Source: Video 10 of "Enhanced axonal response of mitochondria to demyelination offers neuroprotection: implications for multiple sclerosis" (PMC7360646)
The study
The authors examine how neuronal mitochondria behave when axons lose myelin, using mouse cerebellar slices, cultured dorsal root ganglion neurons, mouse spinal cord lesions and multiple sclerosis autopsy tissue.

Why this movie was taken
It is one of a set comparing myelinated and demyelinated Purkinje cell axons in live cerebellar slices from mouse pups. Slices were treated with lysolecithin for 17 h to remove myelin and imaged directly afterwards. Mitochondria carry lentiviral mito-mEOS2, a green protein turned red by 405 nm light. The most proximal 50 µm of axon was photoconverted, so red marks mitochondria already there and green marks unconverted ones from outside that segment. Single panel, stack 8-12 µm deep, one frame per minute for 20 min; the imaged segment is about 85 µm long. In the paper's figure the cell body is to the left.

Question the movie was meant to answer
Do mitochondria move within, into or out of this stretch of demyelinated axon, and in which direction?

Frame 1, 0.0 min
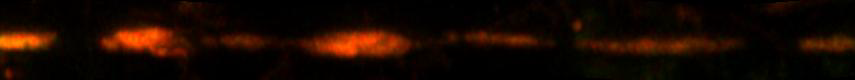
A Purkinje cell axon is being followed through its mitochondria, the only part labelled, so its membrane and any remaining myelin are not visible. These organelles make ATP and buffer calcium. In axons generally, kinesin carries them along microtubules away from the cell body and dynein carries them back, while many stay docked where energy demand is high. Losing myelin exposes axonal membrane and is thought to raise the cost of restoring ion gradients, so the axon may need to recruit mitochondria. Photoconverted mito-mEOS2 marks the residents, and a mitochondrion carrying only the unconverted form would be a newcomer.

At the start, residents dominate. Converted protein fills a row of elongated mitochondrial profiles separated by dark gaps, where the axon presumably continues. Two profiles nearer the presumed cell-body side are about 8-11 µm long and over 2 µm wide, probably clusters of mitochondria or enlarged ones, which this resolution cannot separate. The others are thinner, and one in the distal half reaches roughly 17 µm. Profiles at both ends carry a mixed signal, most simply explained by incomplete conversion, though overlap or fusion with unconverted mitochondria is possible. No clearly unconverted mitochondrion stands out within the axon, and a single frame cannot show which of these are moving.

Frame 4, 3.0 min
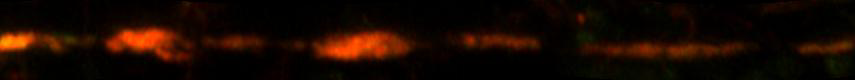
Mitochondria at the end nearest the presumed cell body are beginning to shift, while most residents stay put. Between 1 and 3 min a thin, dim process extends about 3-4 µm from the mixed-signal profile there, into what had been a dark gap. Its forward part carries relatively more unconverted mito-mEOS2 than the bright residents, so it could be one or more mitochondria arriving from outside the converted segment. However, the bright end of the profile shortens by about 1 µm as the process emerges, and unconverted protein in this half of the axon has not yet clearly risen above its starting level. An incompletely converted resident sliding or being drawn out is therefore just as likely. The direction is anterograde if the cell body lies on that side, which would suit kinesin-driven transport. An average advance of roughly 2 µm/min is slow for a motor run and could hide pauses between frames.

Both large clusters and the long distal profile hold their places, shifting by only about half a micrometre along with neighbouring structures, probably tissue drift. This fits docked mitochondria, though three minutes cannot establish lasting anchorage.

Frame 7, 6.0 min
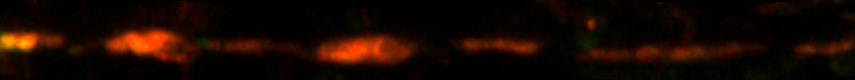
A small mitochondrion carrying mostly unconverted mito-mEOS2 now sits just beyond the first large cluster, where none stood out at 3 min, making it the clearest candidate newcomer so far. The dim unconverted signal ahead of the proximal process is still in the gap at 4 min. At 5 min it has left the gap, and a faint unconverted patch shows at the cluster's far edge; by 6 min a distinct spot lies about 1-2 µm farther on. If these are the same organelle, it passed the cluster within about a minute, at roughly 10 µm/min, and then slowed, which would suit an anterograde motor run followed by a pause. The bright residents hide the passage itself, so a different mitochondrion coming into focus remains possible.

The process noted earlier did not keep advancing as one unit: its mainly converted part now ends closer to the proximal profile, with a faint mixed spot just ahead. It was therefore probably several mitochondria lying end to end. Both clusters and the long distal profile still hold position, which strengthens the case that they are docked while smaller mitochondria move past.

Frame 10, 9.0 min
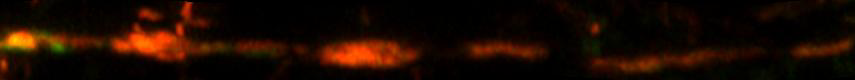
Unconverted mitochondria are now entering the axon from the presumed cell-body side, adding to the evidence for anterograde supply. Unconverted mito-mEOS2 in the proximal half has roughly doubled since 6 min, while converted protein there has changed little. A compact organelle rich in it separates from the distal edge of the proximal profile by 8 min, then advances about 1.5 µm and looks elongated by 9 min. That pace suggests brief motor runs broken by pauses. Beside it, a thin, mostly converted process spans the gap toward the first cluster from 8 min; residents could have slid out from either side.

Beyond that cluster, the earlier newcomer dims at 7-8 min, but by 9 min unconverted signal lies along the thin resident, up to about 7 µm farther on. It may have moved distally, or another may have arrived. The thin resident's own far end has advanced about 1.5 µm, so small residents also creep.

Both clusters and the body of the long distal profile stay docked. Bright fragments beside the first cluster at 9 min also showed for a single minute at 4 min in nearly the same places. They therefore probably belong to a neighbouring process coming into focus rather than to mitochondria leaving the axon.

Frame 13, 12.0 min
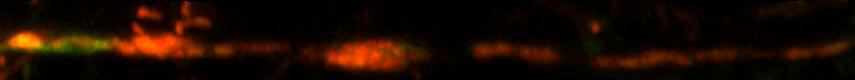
Anterograde supply is now at its strongest, and the newcomer beyond the first cluster seems to have travelled on past the second. At 9 min its unconverted mito-mEOS2 lay along the thin resident. By 10 min that signal has left the resident and a faint patch sits about 4 µm farther on, just short of the second cluster. At 11 min a trace remains at the cluster's near edge while the cluster's middle turns slightly mixed, and at 12 min a weak mixed signal shows at its far edge. That order fits transit through or beside the cluster, although the bright residents partly hide it. Because the thin resident is again mostly converted, passing transport explains its earlier mixed signal better than lasting fusion.

Behind it, more unconverted mitochondria are entering. At 11 min their signal runs alongside the proximal profile, and by 12 min it fills roughly 7 µm up to the first cluster, probably a queue or one elongated organelle. Unconverted protein in the proximal half rises by more than half between 10 and 12 min, so this is addition from outside rather than rearrangement of residents.

The two clusters creep forward by only about half a micrometre. The neighbouring off-axis fragments do not shift, so shared tissue drift may not explain all of it, but the clusters remain essentially docked.

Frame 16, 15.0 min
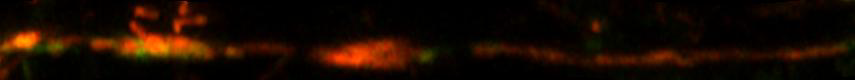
Newly entering mitochondria have now reached the first large cluster and are moving along it, so anterograde supply is advancing deeper into the axon. The front of the unconverted mito-mEOS2 touches the cluster's near edge at 13 min, overlaps its near half at 14 min and lies along its flank almost to the far edge by 15 min. That is roughly 9 µm in three minutes, while the gap behind largely empties, keeping only a small mixed remnant. Transfer of the queue therefore fits better than continuous filling from behind. Its position along one flank suggests passage beside the residents, though fusion cannot be excluded.

Farther on, a compact unconverted mitochondrion becomes distinct at the second cluster's far edge at 13 min and barely moves afterward, supporting the suspected transit followed by a pause.

Both clusters remain docked. In the distal half, thin converted signal now bridges the gap between residents, probably from sliding or stretching, although a focus change is possible.

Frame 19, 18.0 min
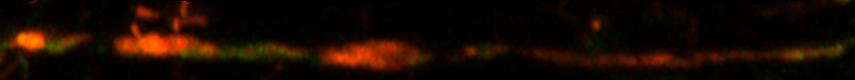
The main group of newcomers leaves the first cluster and crosses to the second, giving the clearest anterograde run so far. The front of the unconverted mito-mEOS2 advances about 5 µm by 16 min and 4 µm more by 17 min, then slows and reaches the second cluster's near edge by 18 min, about 11 µm in all. Its rear clears the first cluster's near half, where residents are again mostly converted by 17 min. That fits motor-driven passage beside docked mitochondria better than lasting fusion, which would leave mixed protein behind. The signal also lengthens to about 14 µm, so its members may be spreading out.

Beyond the second cluster, the paused mitochondrion at its far edge dims, and at 17 min a small unconverted spot lies about 3 µm farther on, against the proximal tip of the distal residents. It may have moved on.

Movement is not all one way. That tip creeps about 1.5 µm toward the presumed cell body and, by 18 min, forms a separate mixed fragment. At the axon's distal end, unconverted signal spreads about 3-4 µm inward by 17 min while the converted signal holds steady, suggesting retrograde entry, although focus change or fusion could contribute. Both clusters remain docked.

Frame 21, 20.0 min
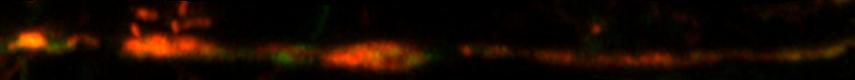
The newcomers split at the second cluster: some appear to pass into it while most bunch up behind. Unconverted mito-mEOS2 is spread along the gap at 18-19 min, but by 20 min most of what remains there is a compact spot about 3-4 µm before the cluster, and the stretch behind it has dimmed. Over the same two minutes the cluster's far half turns mixed, first at 19 min and more strongly at 20 min, when fresh unconverted signal also shows at its far edge. The leading members have therefore probably run through or beside the residents, as the earlier newcomer did, while trailing ones pause. Brief fusion is possible too.

No clear new entry from the presumed cell-body end adds to this: unconverted protein in the proximal half has been roughly level since about 13 min, so the traffic now is mainly the earlier group travelling on.

Near the proximal profile, a mainly converted fragment advances just under 1 µm and separates from unconverted signal behind it, so residents move too. In the distal half, the mixed fragment splits into two parts, while the suspected retrograde entry makes no clear further progress.

Both clusters remain docked. Over 20 min, this axon shows mainly anterograde entry past stationary residents; one axon cannot show that demyelination caused it.

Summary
This Purkinje axon keeps most of its mitochondria docked, where they can supply ATP and buffer calcium, while newcomers travel past in bursts and pauses. Converted mito-mEOS2 marks residents; mostly unconverted protein marks probable arrivals. Two large resident clusters stay throughout the 20 min; the first shifts about 2 µm distally and the second about 1 µm. Tissue drift probably accounts for part, but off-axis neighbours barely moved from 9 to 14 min while the first cluster advanced about 1 µm, so slow creep or local tissue deformation is possible.

By 5-6 min a candidate newcomer has passed the first cluster, and it or a successor appears to pass the second at 11-12 min and pause at its far edge. Most entry comes between about 6 and 13 min, when unconverted protein in the proximal half roughly triples; it then stays about level. The larger group fills the gap before the first cluster by 12 min, runs along its flank by 15 min, and reaches the second by 18 min. At 19-20 min its leading part seems to run into or past that cluster while the rest bunches just short of it. This saltatory advance fits motor-driven, probably kinesin-based, transport.

Distally, thin residents become almost continuous by 13-15 min, then separate near their proximal tip. Unconverted signal also spreads inward from the distal end by 17 min, suggesting limited retrograde entry.

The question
Partly answered. Mitochondria clearly move within this stretch and very probably enter it, mainly anterogradely if the cell body lies on the presumed side. The best evidence is the unconverted group before the first cluster at 12 min, along it at 15 min and near the second cluster at 18-20 min. Incompletely converted residents were present, because the end profiles were mixed at the start. They cannot easily explain a threefold rise in unconverted protein while converted protein changed little, though focus change could add to it. Resident movement is small: the thin resident between the clusters creeps about 2-3 µm distally by 15 min, a proximal fragment advances and the distal tip creeps back. Retrograde entry at 17 min is only suggestive, and no exit is clearly seen. One axon without a myelinated comparison cannot show that demyelination changed the traffic.

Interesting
Newcomers slow or gather beside the clusters (12, 13-16, 18 and 20 min). Clusters may obstruct traffic or mark sites of high demand or calcium that halt motors. Confidence is moderate for the pausing, low for the cause. Faster imaging with a calcium reporter, or manipulating Miro or syntaphilin, could separate these.

The first cluster looks mixed during passage at 13-15 min but is again mostly converted by 17 min, and the second turns mixed only at 11-12 and 19-20 min. Newcomers probably pass without lasting fusion, though brief contact or limited exchange would be missed. Confidence is moderate. Super-resolution imaging, or photoactivating matrix protein in single newcomers and testing for its transfer, could tell.

Thin distal residents bridge a gap by 13-14 min, and a mixed fragment separates by 18 min. This could reflect sliding, elongation or fusion followed by fission, but a focus change is possible, so confidence is low. An outer-membrane marker with faster volumetric imaging, with and without Drp1 or mitofusin inhibition, would test it.

